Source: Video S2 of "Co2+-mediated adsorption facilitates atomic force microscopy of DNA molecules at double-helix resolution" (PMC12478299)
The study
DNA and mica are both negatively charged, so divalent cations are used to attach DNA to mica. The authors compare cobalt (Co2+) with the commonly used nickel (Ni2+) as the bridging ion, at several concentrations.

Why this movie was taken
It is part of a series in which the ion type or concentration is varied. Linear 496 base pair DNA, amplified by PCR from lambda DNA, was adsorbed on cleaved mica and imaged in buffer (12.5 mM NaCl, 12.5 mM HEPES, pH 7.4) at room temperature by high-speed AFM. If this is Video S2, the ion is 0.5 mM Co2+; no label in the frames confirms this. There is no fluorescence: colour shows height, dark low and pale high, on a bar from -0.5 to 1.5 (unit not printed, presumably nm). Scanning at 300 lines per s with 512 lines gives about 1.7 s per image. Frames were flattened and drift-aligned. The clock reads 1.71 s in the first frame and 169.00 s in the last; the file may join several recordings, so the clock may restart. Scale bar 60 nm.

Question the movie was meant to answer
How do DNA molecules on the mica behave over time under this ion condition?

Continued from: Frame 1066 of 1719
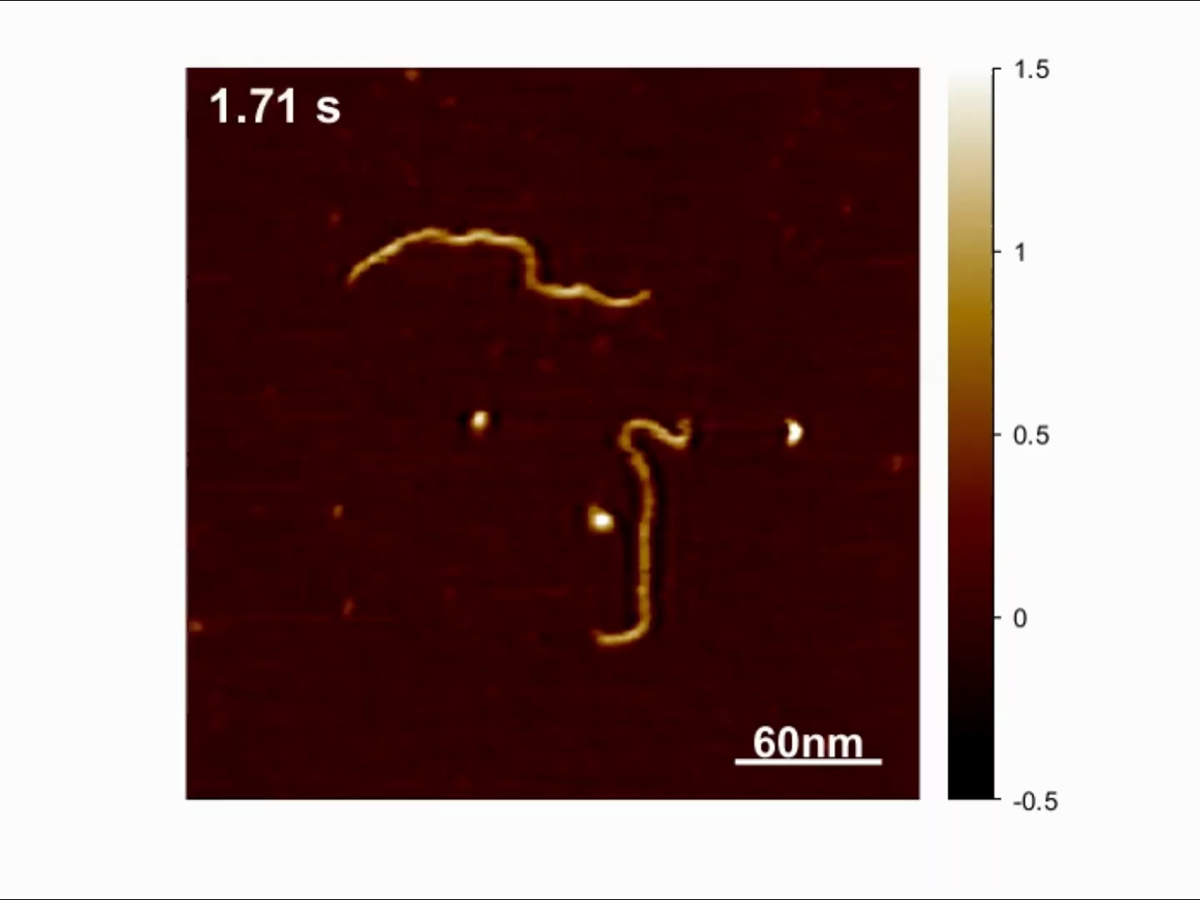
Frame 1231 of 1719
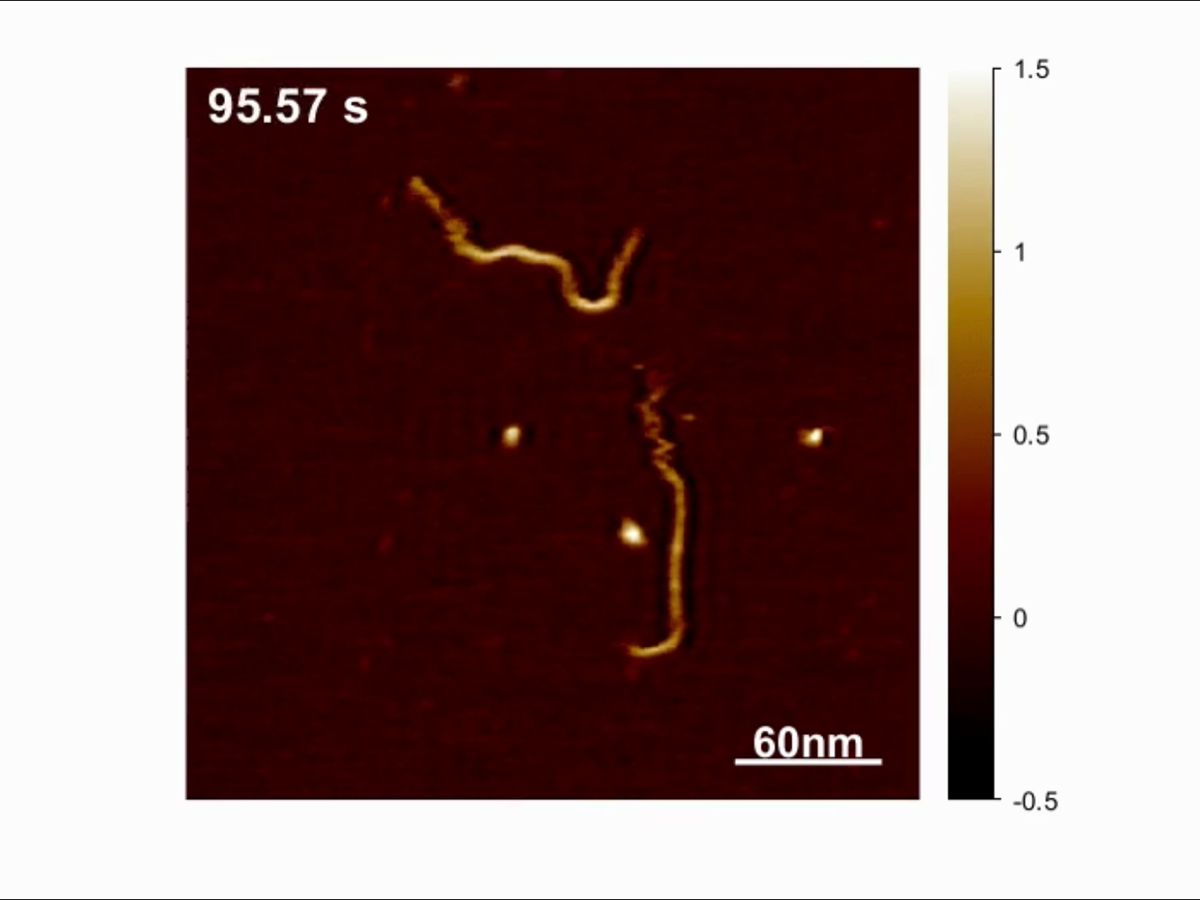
The DNA stays attached, but its bends relax where the surface hold fails. The lower molecule keeps its tight turn for 46 s, with only the tip of its short arm fraying. The turn then gives way within two scans: the arm is in pieces at 48 s and by 49 s has swung up into a jagged extension of the stem. At 65 s it is one smooth, gently wavy strand. Bridges around the turn probably broke together, letting duplex stiffness release stored bending energy. The upper 45 nm or so then turns zigzag at 80 s and is only partly caught at 96 s, probably jumping between line passes. The lower stem, corner and foot follow only the shared drift of about 15 nm, so this end remains the anchor.

The upper molecule loosens at both ends around a steadier middle. Its right arm jumps from flat to upright at 9–10 s and stays there, apart from one scan at 80 s when it curls back onto its own strand; it is open again within a few seconds. The left end is steady to 73 s, is caught in two courses at 75 s and in pieces at 80 s, and is connected again by 84 s, its tip displaced roughly 50 nm beyond drift. That recovery favours release and rebinding over cutting, though the tip may have helped.

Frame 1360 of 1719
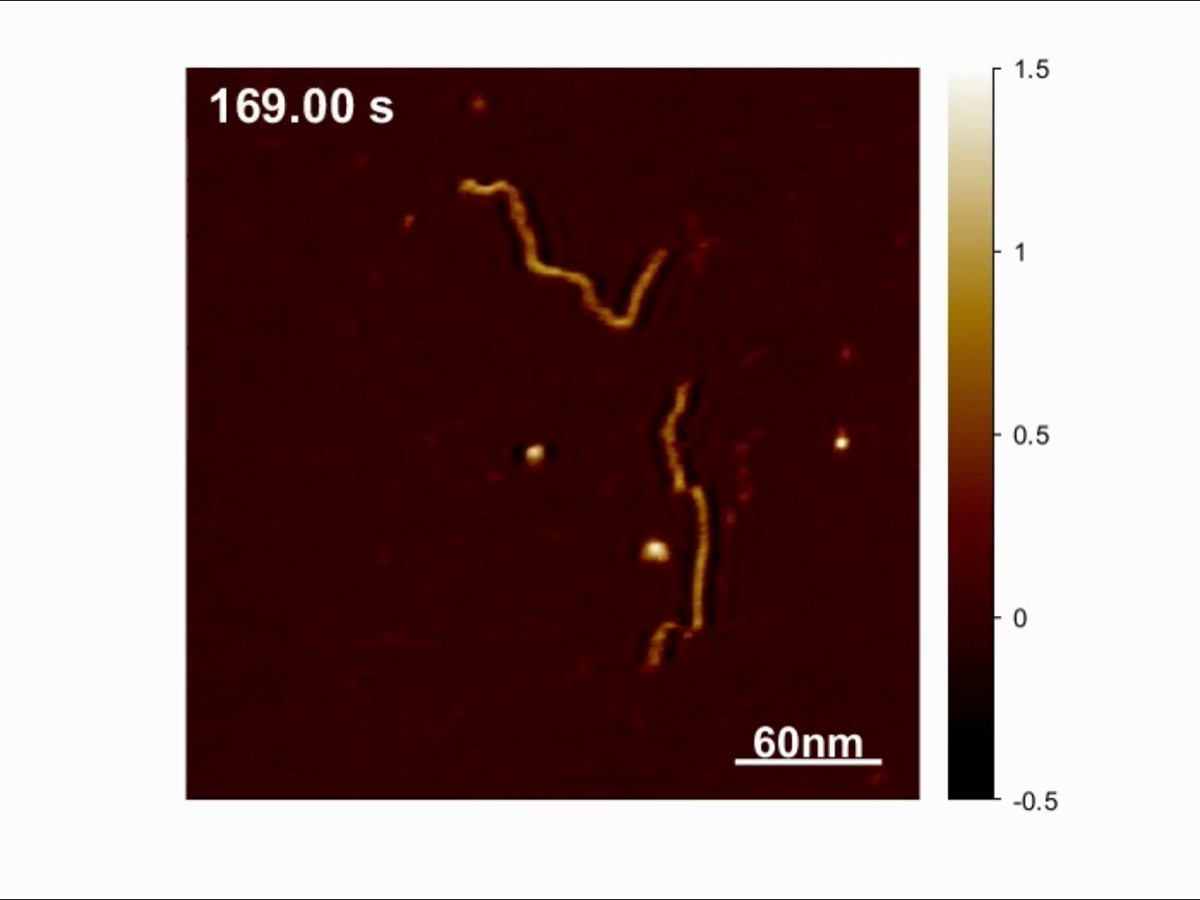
The DNA stays attached to the end of this recording, and both duplexes recover from local release. The lower molecule's upper part, only partly caught at 96 s, is one strand at the next scan; its tip hooks over, frays later and settles upright, so that stretch was mobile, not cut. The opposite end holds until 137 s, and then its corner starts to switch between two positions. It jumps up for one scan at 138 s, again at 150–154 s and at 159 s, returning each time, and from 162 s it stays in the raised position, about 15 nm up the stem, with the foot now pointing downward. At 150 and 162 s both courses appear in one image, so the segment jumped while it was being scanned. The foot's tip departs from the roughly 12 nm drift by no more than a few nanometres, so it is the tip alone that anchors this end. Bridges at the corner probably broke and re-formed, leaving two nearly equally held shapes.

The upper molecule's left limb swings flat by 119 s and steep by 130 s, its outer tip later bending sideways. Its neighbouring arch flattens into a slope, while the right arm curls inward at 131–145 s, closing onto its own strand for one scan at 143 s, and reopens. Broken bridges probably let the stiff duplex pivot until new ones formed, perhaps aided by the tip.

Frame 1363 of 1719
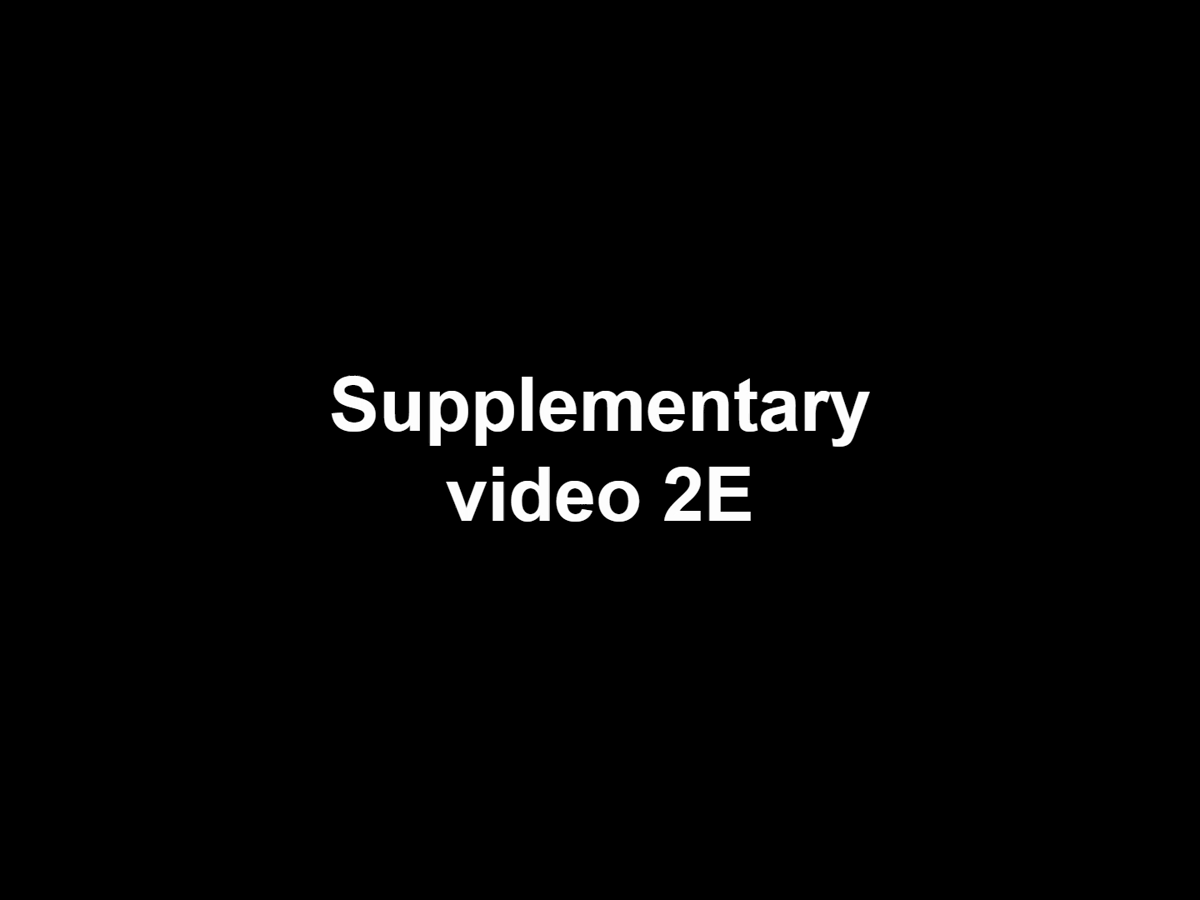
No DNA behaviour can be read here: the 2D recording stops at 169 s and a title card for video 2E replaces it, so the molecules have not detached. In the last scan both duplexes were still adsorbed. The lower one's corner had been in its raised position for five scans, longer than in its earlier jumps, but whether it had settled there stays open.

Across the three recordings watched so far, ends, bends and corners let go within seconds to tens of seconds, yet no complete molecule was clearly seen to leave the mica in about 130–170 s. That difference is what many weak ion bridges acting together would produce: one site can fail alone, but escape probably requires nearly all of them to fail at once. The trio of tall bodies in 2D has no counterpart in 2C, so the two are most likely separate fields despite their similar layout. The card names no ion or concentration, so 2E is only presumed to be the same condition.

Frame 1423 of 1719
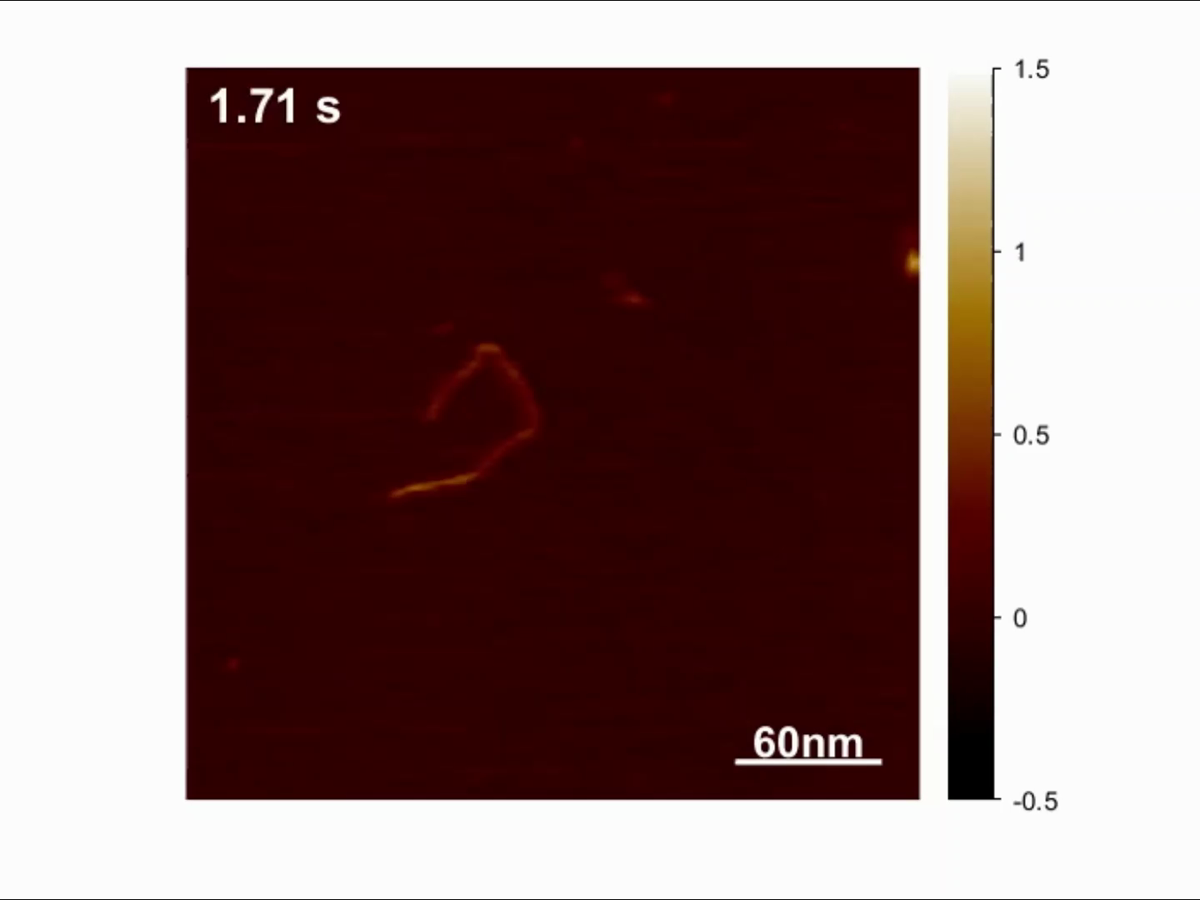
The DNA in video 2E starts as one continuous duplex adsorbed on otherwise sparse mica. The clock restarts at 1.71 s and the layout differs from 2D, so this is probably a new molecule. Its contour of roughly 145 nm matches the complete molecules in 2C and 2D. It bends into an open hook with its ends about 35 nm apart, so the ends do not touch.

The sharpest bend, roughly a right angle at the apex, should cost several kT if it turns over about 15 nm, so ion bridges probably help hold it. The other bends are gentler, and one end arm runs nearly straight for about 35 nm. Neither end is frayed, so the whole duplex stayed still enough to be traced in this scan.

This duplex reads only about 0.35 high along its axis, against about 1.0 in 2C and 0.7 in 2D (presumably nm), though B-form DNA is nominally 2 nm thick. AFM heights of such thin objects are usually too low (PMC3166059), and the step between recordings probably reflects tip and imaging force rather than a different molecule, so mobility here need not be governed by the ions alone. The straight arm and apex read taller, but both lie along the scan lines, where the tip tracks better.

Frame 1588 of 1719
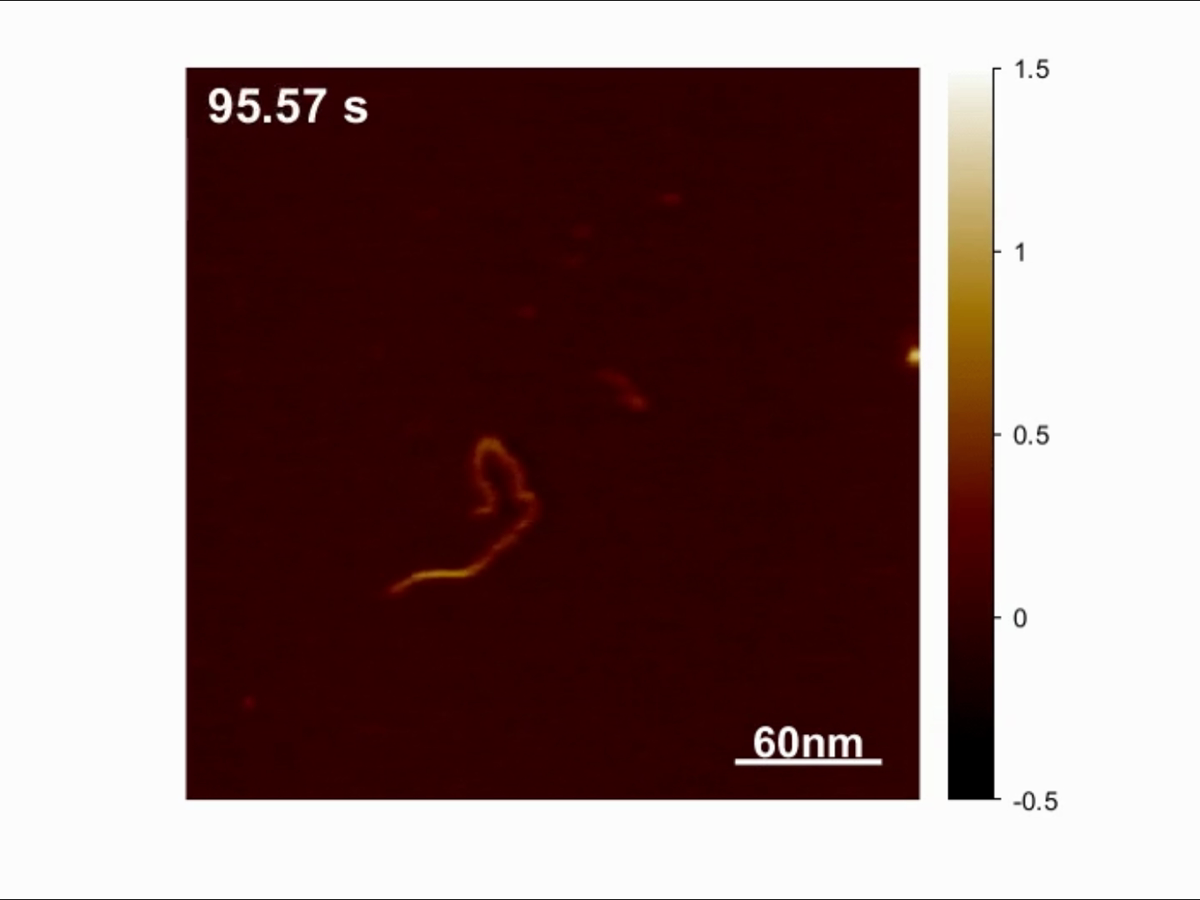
The DNA's end arm flips repeatedly about the apex before it is caught as a tight hairpin, while the rest of the duplex stays held. At 8.5 s the arm is thrown out beyond the apex for one scan and then returns. At 17 s it appears in two places, stretched out beyond the apex and as a detached streak near its old position, so it most likely jumped between line passes. It lies inside at 20 s, is in pieces at 22–26 s, is one inward strand at 32 s and points outward again at 41–43 s. From 46 s it lies roughly 15–20 nm from the opposite limb with its tip hooked outward, and that layout lasts about 50 s, to 96 s, with the tip about 20 nm from its starting place after correcting for the shared drift of about 40 nm.

The apex follows that drift, so it works as a hinge. A smooth turn this tight should cost about 10 kT. Unlike the turn in 2D that relaxed, this one stored more bending energy, so recaptured ion bridges along the arm probably hold it.

The straight arm doubles or kinks mid-length at 39–43 s and 61–67 s and settles into a shallow S, its end fixed. The limb facing the hairpin kinks for a scan at 46 s and again by 96 s, so held stretches still rearrange locally.

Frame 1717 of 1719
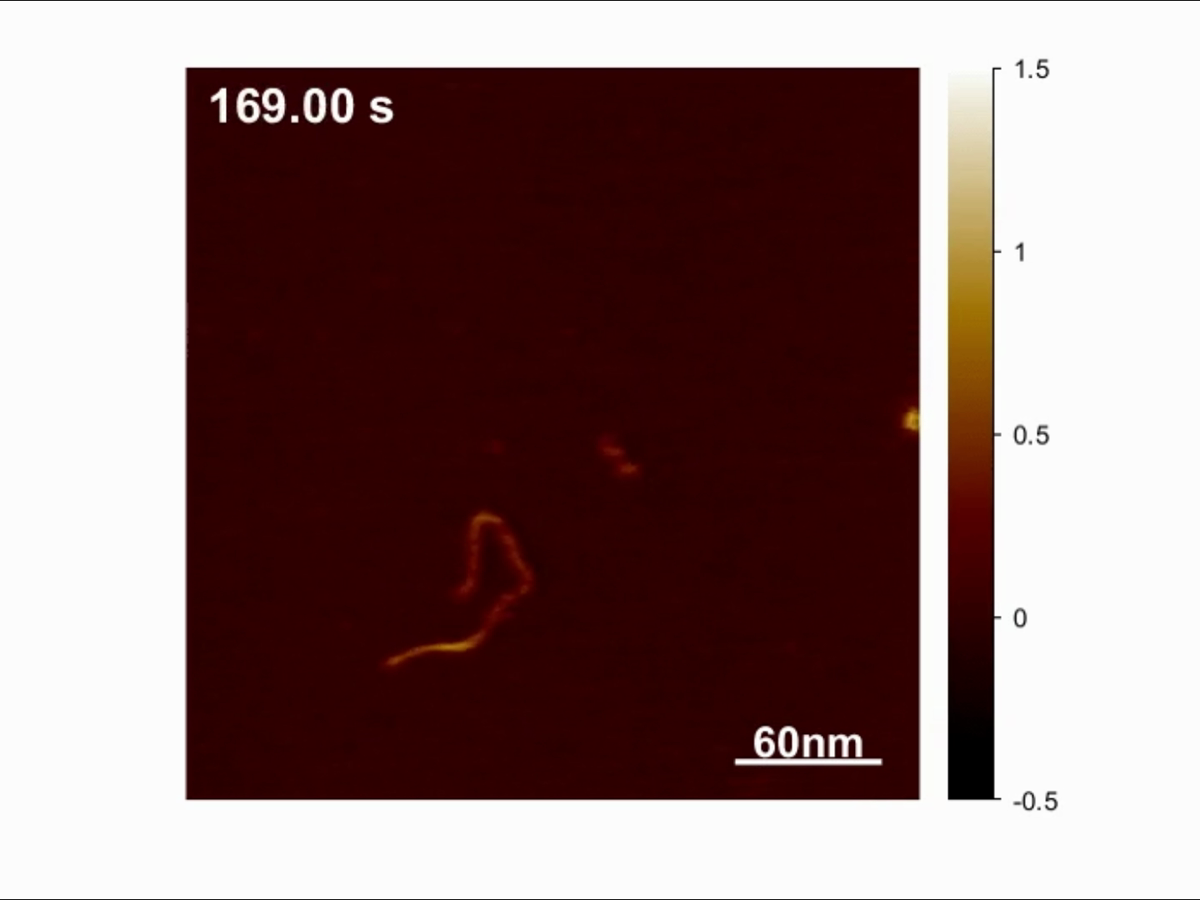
The DNA's hairpin is a recurrent shape rather than a permanent one. The arm straightens and tucks in to about 14 nm from the facing limb at 106–108 s, then lets go. It is in pieces at 113 s, caught in both positions at 114 s and fully outward beyond the apex at 116 s. It is inward at 118 s, broken again at 119 s and back inside as one strand by 123–125 s, so it was released and recaptured, not cut. The outward course repeats the one it took before the hairpin set, which suggests that the arm swings about the apex between a few preferred positions. From about 140 s it is straighter and by 169 s ends about 25 nm from the limb, up from 19 nm at 96 s. This wider turn probably relieves some bending energy.

The apex and straight arm's end follow the roughly 25–30 nm drift, and the shallow S persists, so these contacts outlast the hairpin arm's. The facing limb's kink is gone by 107 s, but the stretch below its corner roughens at 169 s.

The molecule ends still adsorbed. As in the other recordings, this fits many weak, renewable ion bridges that hold the duplex while letting segments move; tip forces may contribute.

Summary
Negatively charged DNA stays on negatively charged mica probably because many weak divalent-cation bridges hold it. Each can fail and re-form, so duplexes rearrange locally without leaving. The file holds five recordings, 2A to 2E, each with its own clock; the notes follow 2B to 2E.

In 2A, a molecule that starts as a ring-like curve folds into a hairpin by about 60–70 s and is still folded at 169 s. In 2B, a hook's arm broke into pieces at 94 s, was whole at 99 s and kept swinging, while a knobbed molecule folded by 22 s, collapsed for one scan at 148 s and was disrupted from 162 to 167 s. In 2C, the upper molecule's corner relaxed by 53 s and its outer end moved at 92–94 s, then curled by 107 s. The lower molecule formed and lost rings, and its hook collapsed at 131–133 s. In 2D, a tight turn held for 46 s and opened within about 3 s; the opposite corner switched between two positions from 138 s and stayed raised from 162 s. In 2E, an arm swung in and out until 43 s, held as a hairpin for about 50 s or more, was thrown out at 113–119 s and was recaptured.

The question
The movie answers partly. Under this condition, DNA stays adsorbed for about 130–170 s but is not fixed: ends, bends and short stretches release and rebind within seconds to tens of seconds, while other contacts persist. The clearest evidence is the hook (frames 580–634), the upper molecule in 2C (862–997), the turn and the switching corner in 2D (1066–1360) and the arm in 2E (1423–1717). No complete molecule was clearly seen to detach, although one left view undetermined.

The cards confirm Video S2 but name no ion, so 0.5 mM Co2+ is inferred. In other work, adhesion between adsorbed DNA and bare mica was measured in cobalt but not magnesium solution (PMC4326959), so cobalt bridging is plausible. The paper's other movies carry no ion labels either, so without a labelled nickel or concentration comparison, or a scan-force control, the cation's effect cannot be separated from the tip's. High-speed AFM can break even biotin–streptavidin bonds under gentle scanning (PMC7496922).

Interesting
1. Tight turns recur in several molecules, and 2C's hook collapsed almost onto itself. Cations may stabilise bends or reduce repulsion between duplexes; crossing, kinks and tip pushing are alternatives. Recurrence is clear, the cause uncertain. Test by varying ion, salt and scan force, with higher-resolution height profiles.

2. Contacts differ in lifetime, and some segments return to the same few positions: 2C's foot end and 2E's hinge lasted, while 2D's corner and 2E's arm flipped back and forth. This could reflect DNA sequence, mica sites or chance. I am fairly sure of the difference, not its source. All molecules should share one sequence, so label one end, map contact lifetimes along the DNA and compare with other sequences and mica areas.

3. The same DNA reads about 1.3 high or more in 2B but only 0.35 in 2E (presumably nm; nominal thickness 2 nm), yet on average only about 3–6% of the imaged DNA moves more than 2.5 nm between scans in every recording. Tip shape or force probably sets the height; that mobility does not follow it is suggestive only. Contours of about 135–155 nm, not 169 nm, may reflect smoothing, missed ends or calibration; a partial shift toward the shorter A-form is speculative. Test by stepping the force on one molecule, with length standards.

